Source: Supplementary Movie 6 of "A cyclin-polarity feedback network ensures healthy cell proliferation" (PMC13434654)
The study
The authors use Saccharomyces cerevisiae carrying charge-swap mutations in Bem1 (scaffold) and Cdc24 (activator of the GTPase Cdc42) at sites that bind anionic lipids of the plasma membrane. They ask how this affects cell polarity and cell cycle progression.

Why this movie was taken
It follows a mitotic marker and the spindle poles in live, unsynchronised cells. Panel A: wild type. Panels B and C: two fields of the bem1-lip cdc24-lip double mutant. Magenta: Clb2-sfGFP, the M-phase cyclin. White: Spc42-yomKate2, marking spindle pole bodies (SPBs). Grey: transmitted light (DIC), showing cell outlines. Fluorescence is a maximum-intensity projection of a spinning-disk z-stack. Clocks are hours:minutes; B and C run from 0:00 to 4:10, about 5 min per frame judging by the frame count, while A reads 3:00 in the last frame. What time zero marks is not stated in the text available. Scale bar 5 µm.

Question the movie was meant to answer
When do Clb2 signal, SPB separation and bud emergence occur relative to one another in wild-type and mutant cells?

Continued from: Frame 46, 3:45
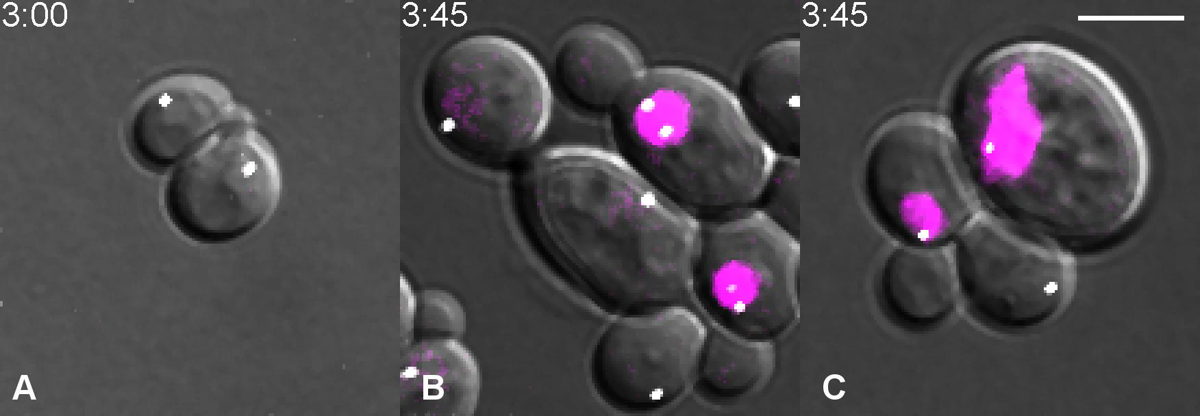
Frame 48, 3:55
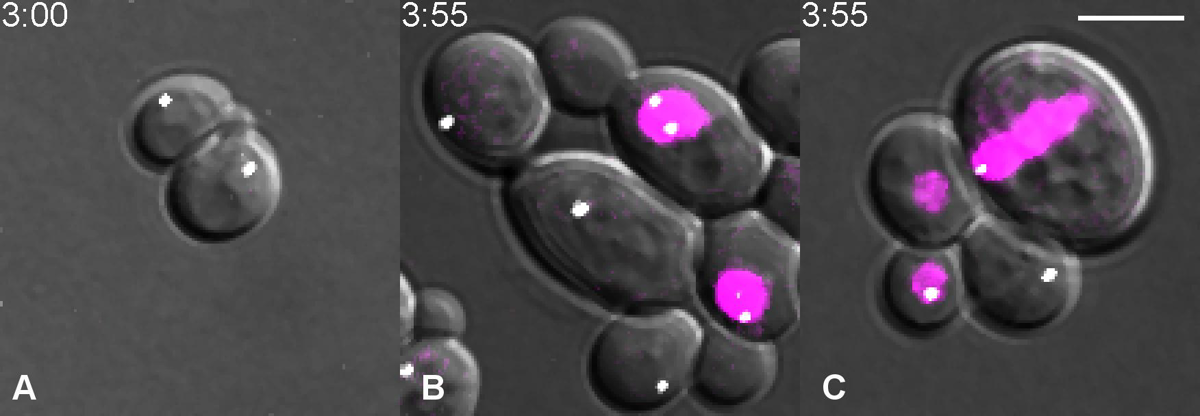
Panel C's left neighbour enters anaphase on a near-wild-type schedule, which settles that the bud is its own. Its brighter pole leads the nucleus through the neck at 3:50, and two nuclei have separated by 3:55, about 45 minutes after budding. Each holds less Clb2, consistent again with partition plus early APC/C-Cdc20 destruction. Mutant cells that bud promptly can therefore still keep polarity and mitosis in step.

Beside it, the large cell remains unbudded and Clb2-rich. Its nucleus is deeply indented at 3:50, then becomes a bar over 6 µm long, with an SPB at the end against the cortex. A faint possible second focus appears across the nucleus at 3:50 only. The bar makes spindle elongation inside the mother more plausible than I allowed, but without a second pole at its far end, envelope deformation remains possible.

Panel B's two budded cells stay before anaphase; the lower-right nucleus shifts toward its neck, one pole leading. The late-budding pair is now Clb2-free, with one SPB each, as in G1.

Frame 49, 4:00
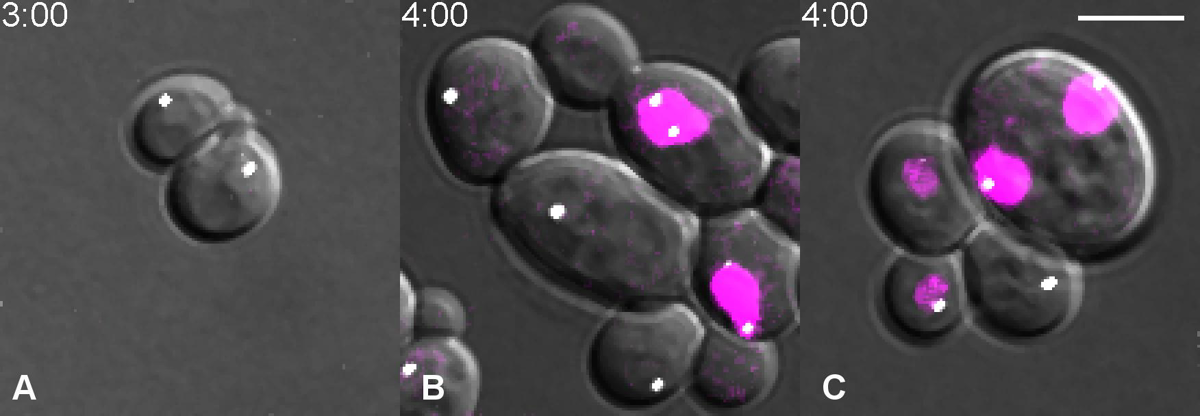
Panel C's large cell divides its nucleus inside the mother without a visible bud, so the brake on anaphase delays the spindle but does not hold it indefinitely. The bar-shaped nucleus of 3:55 resolves by 4:00 into two rounded, Clb2-filled nuclei, each with its own SPB, about 7 µm apart at opposite sides of the cell. This corrects my preference for envelope deformation: the bar was anaphase, at least from 3:55. It comes about 3 hours 20 minutes after the poles separated, consistent with escape from a Swe1-type delay. Clb2 stays high in both nuclei. With no pole in a bud, the spindle position checkpoint known from other work would be expected to restrain mitotic exit, but five minutes is too short to judge.

Panel B's lower-right cell enters anaphase on a normal axis, its nucleus tapering into the neck as the poles part from about 1 to 3 µm, roughly 40 minutes after budding. The upper cell still waits. In Panel C's left pair, nuclear Clb2 fades further.

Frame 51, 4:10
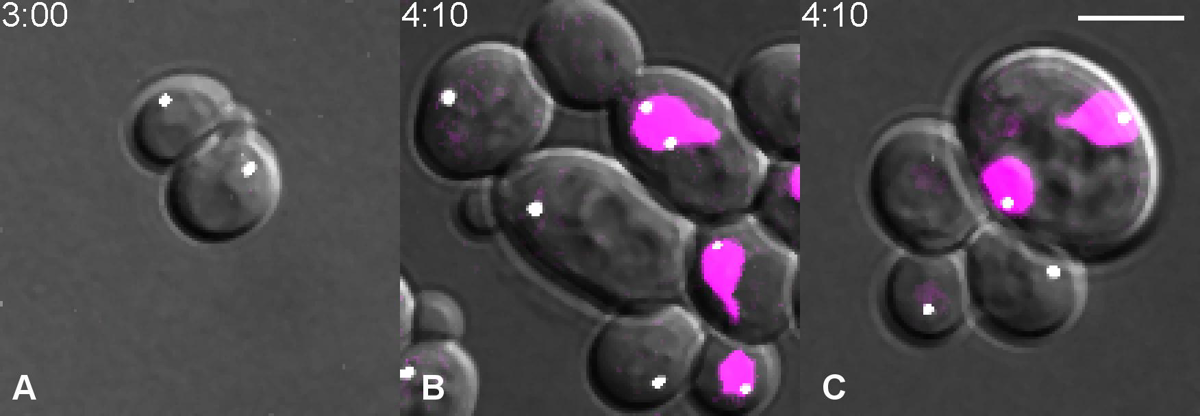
The late-budding mother in panel B probably rebuds promptly: a small bud appears beside its previous division site at 4:05 and reaches almost 2 µm by 4:10, about 20 minutes after mitotic exit. It sits against this mother more closely than against the adjoining daughter, though ownership is not certain. The mother's single SPB focus moves toward it, with no nuclear Clb2. If the bud is the mother's, the polarity delay varies between cycles of one cell, as it did in the upper cell, which probably budded before Clb2 rose in its first cycle and only after pole separation in its second.

The lower-right cell threads its nucleus through the neck at 4:05 and divides it by 4:10, poles about 7 µm apart and Clb2 still saturated. The upper cell remains before anaphase; its nuclear extension lies off the spindle axis, so is probably a flare.

In panel C, the left pair's Clb2 falls to traces about 20 minutes after anaphase began. The large binucleate cell still keeps both nuclei Clb2-rich, one with a tail. Ten minutes of high Clb2 does not show a spindle position checkpoint arrest: panel B's late-budding cell also kept Clb2-rich nuclei for 15 minutes after anaphase began. In Supplementary Movie 4, one unbudded mutant lost most of its Clb2 about 20 minutes after its nucleus divided.

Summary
In budding yeast, Cdc24-activated Cdc42 places the bud while the Cdk-driven nuclear cycle separates the SPBs and accumulates Clb2. In the wild-type cell these stay in step: a bud by 1:25, resolved poles at 1:35, nuclear Clb2 at 1:45 to 1:50, anaphase at 2:05 and Clb2 nearly gone by 2:25. The double mutant links them loosely. Panel B's left cell separated its poles by 0:25 and had clear Clb2 by 1:50, yet budded only at about 2:30; anaphase followed at 3:10 and Clb2 loss by 3:45. Its upper cell probably budded before Clb2 rose in its first cycle and exited mitosis by 1:25, but in the next cycle it resolved poles at 2:40 with weak Clb2 and budded only at 3:25. Panel C's large cell had separate poles from 0:40 and weak Clb2 from 1:05, never visibly budded, and divided its nucleus inside the mother by 4:00. Other mutants, including panel B's lower-right cell and panel C's left neighbour, budded first and completed mitosis on time, so the spindle and Clb2-destruction machinery work. The variable step is polarity, probably because weakened membrane binding makes Cdc42 activation unreliable.

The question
The movie answers this partly. Wild type runs bud, SPB separation, then Clb2, at about 10-minute steps (1:25, 1:35, 1:45 to 1:50), but this is one cell. Mutants can invert the order to SPB separation, Clb2, then bud: panel B's left cell (0:25, faint from about 1:00 and clear by 1:50, 2:30). Panel C's large cell reached the first two at 0:40 and 1:05 and never visibly budded. Panel B's upper cell, in its second cycle, also had Clb2 and separated poles before its bud (faint Clb2 from 2:20, poles resolved 2:40, bud 3:25), but its elongated SPB signal leaves the order of the first two open. Bud-first mutants also occur: panel B's lower-right cell (bud 0:55, poles 1:05, Clb2 1:15) and panel C's left neighbour (bud by 3:05, Clb2 3:20). The new pole is dim, and in later bud-first cycles it was resolved only after Clb2 appeared, so bud timing is the safer comparison. Few cells, projected poles, crowded outlines and 5-minute sampling prevent estimates of frequency or exact intervals.

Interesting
First, anaphase followed budding by about 40 minutes in wild type and in the late-budding mutant, despite the latter's long-separated poles and high Clb2. A bud-dependent brake such as Swe1, which phosphorylates Cdc28 on tyrosine 19 when budding fails (PMC7876276), could explain this. Supplementary Movie 8 agrees: spindles of two unbudded cells, both with poles apart by about 0:55, elongated at 2:35 in the double mutant but at 1:40 when Cdc28 also carried Y19F. That is one cell each. Scoring many unbudded cells with and without SWE1 would test it.

Second, panel C's large cell became binucleate at 4:00, and both nuclei stayed Clb2-rich to 4:10. The spindle position checkpoint could delay exit here, but ten minutes is no longer than budded cells take. In Supplementary Movie 4, one unbudded mutant lost most of its Clb2 about 20 minutes after nuclear division, so a lasting arrest is not a rule. Longer imaging, with BUB2 deleted and Cdc14 release followed, would test this.

Third, late budding seems not to be a fixed trait of a cell. Panel B's upper cell probably budded before Clb2 once and after it the next time, and the late-budding mother probably rebudded promptly, by 4:05. Polarity failure may be stochastic, or depend on size or a previous bud site. Part of the first bud was off-field and the last bud's ownership is only probable. Tracking Cdc42-GTP and septins through successive cycles in isolated lineages would test it.

